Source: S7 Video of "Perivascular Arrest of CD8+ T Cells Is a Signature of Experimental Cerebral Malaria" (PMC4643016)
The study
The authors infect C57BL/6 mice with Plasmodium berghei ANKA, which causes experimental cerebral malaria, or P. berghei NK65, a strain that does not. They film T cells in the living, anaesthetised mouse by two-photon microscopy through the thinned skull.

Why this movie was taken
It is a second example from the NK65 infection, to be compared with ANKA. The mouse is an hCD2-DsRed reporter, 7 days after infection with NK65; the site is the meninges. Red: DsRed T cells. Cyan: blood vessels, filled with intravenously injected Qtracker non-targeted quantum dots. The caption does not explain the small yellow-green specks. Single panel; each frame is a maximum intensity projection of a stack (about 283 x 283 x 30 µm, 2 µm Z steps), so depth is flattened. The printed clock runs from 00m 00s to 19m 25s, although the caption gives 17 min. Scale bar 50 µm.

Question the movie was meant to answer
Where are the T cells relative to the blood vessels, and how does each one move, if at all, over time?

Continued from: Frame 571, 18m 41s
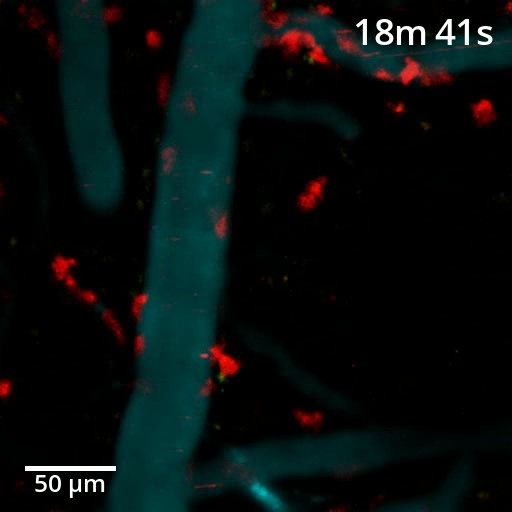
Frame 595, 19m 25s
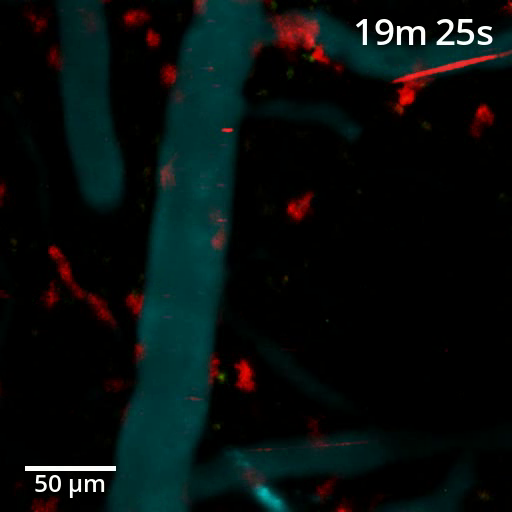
T cells finish the movie still trafficking between vessel walls and tissue. The cell that crossed the trunk frees its rear by about 19m 10s and ends about 12 µm farther into tissue, so its stop at the right wall was temporary. Material left there is probably the low right-hand cell, which was already climbing. A bright cell on the upper branch likewise moves about 12 µm off it, as a long streak, probably a fast-flowing cell, passes.

Along the microvessel, the leading body forks, then resolves into a compact cell off to one side and an elongated cell on the vessel's line. Its earlier compaction may therefore have been partly two cells overlapping, not contraction alone. The third cell follows about 13 µm, closing up the file.

The upper round cell has held for over 19 minutes, perhaps through a stable contact. Overall, most T cells on or near these NK65 vessels crawl, pausing only locally, though inside versus outside the wall often remains unresolved.

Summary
Seven days into NK65 infection, meningeal T cells form a mobile population that trades places between vessel walls and tissue while blood keeps flowing. At 00m 00s, cells already lie along the trunk, over it and tens of micrometres away. From the first minute many crawl, some at about 15–25 µm/min, changing lobes and trailing tails as expected of actin-driven amoeboid migration.

Cells over the trunk move in opposite directions (03m 54s, 11m 05s) or across it (17m 12s–17m 57s), so flow is not simply pushing them. Contacts at the wall often break within a minute (04m 08s). Brief trails of spots probably mark rolling at several to perhaps 25 µm/s; one, at about 11m 20s, preceded apparent arrest. After 12m 18s a thin microvessel gathered T cells into a file.

One round cell near the upper trunk held throughout, within about 3 µm. Cells often dimmed on moving over the trunk and brightened on leaving, consistent with passage beneath the blood. The movie resolved no endothelial crossing and showed no general arrest.

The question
How the cells move is fairly clear: most T cells on or near the vessels crawl with pauses, some probably roll, and others pass in the blood as dashes or streaks. Long holding is rare. Besides the round cell, one at lower left stayed within about 10 µm for over 16 minutes before leaving; a small object below the upper branch also stayed, but it shares the specks' signal and may not be a T cell. The sequences at 02m 56s–04m 53s and 17m 12s–19m 25s show the crawling best.

Beside one ANKA movie of the study, the contrast is strong. After about a minute, T cells still covered 28% of their former area here and 38% in the other NK65 example, but 70% with ANKA; sites occupied for over 80% of the movie numbered 1, 7 and 18. These are single movies.

Where the cells are is less clear. Cells well away from visible vessels, as at 00m 00s and 19m 25s, are probably extravascular. Cells over or touching a vessel could be luminal, in its wall or perivascular, because depth is flattened. Dimming alone cannot decide: in ANKA infection, cells obscured by a vascular quantum-dot mask were counted as luminal (PMC5131904). Identities can also be lost where cells overlap.

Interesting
T cells gather where the upper branch meets the trunk, near yellow-green specks. A first group (07m 20s–08m 35s) had largely dispersed by 10m 20s; a larger one formed from about 13m 16s and lasted to 19m 25s. In the study's NK65 movie with CX3CR1 reporter cells, such cells line vessels and branch points, so phagocytes, chemokine or adhesion molecules could retain T cells here. The gathering is clear, its cause a guess. Counting cells in 3D with CX3CR1⁺ cells labelled, and blocking ICAM-1 or chemokine receptors, would test this.

T cells line up along the left microvessel (15m 28s, 19m 25s). They may share a perivascular track or squeeze through its lumen. The file is clear; its side of the wall is not. Z-resolved imaging with labelled endothelium and basement membrane would tell.

Beside the lower branch, faint quantum-dot specks appear in the first two minutes; a much brighter column follows at about 10m 49s–11m 05s, directly behind a T cell in what looks like a narrow side vessel. Cell and column then creep together about 14 µm toward the branch by 15m 58s. The T cell may plug the lumen and hold concentrated tracer behind it, but phagocyte uptake or leakage is possible. Bright tracer also occurs in the other NK65 movie and the ANKA movie, so it is not peculiar to this field. A second plasma tracer plus endothelial, macrophage and platelet labels would separate these.

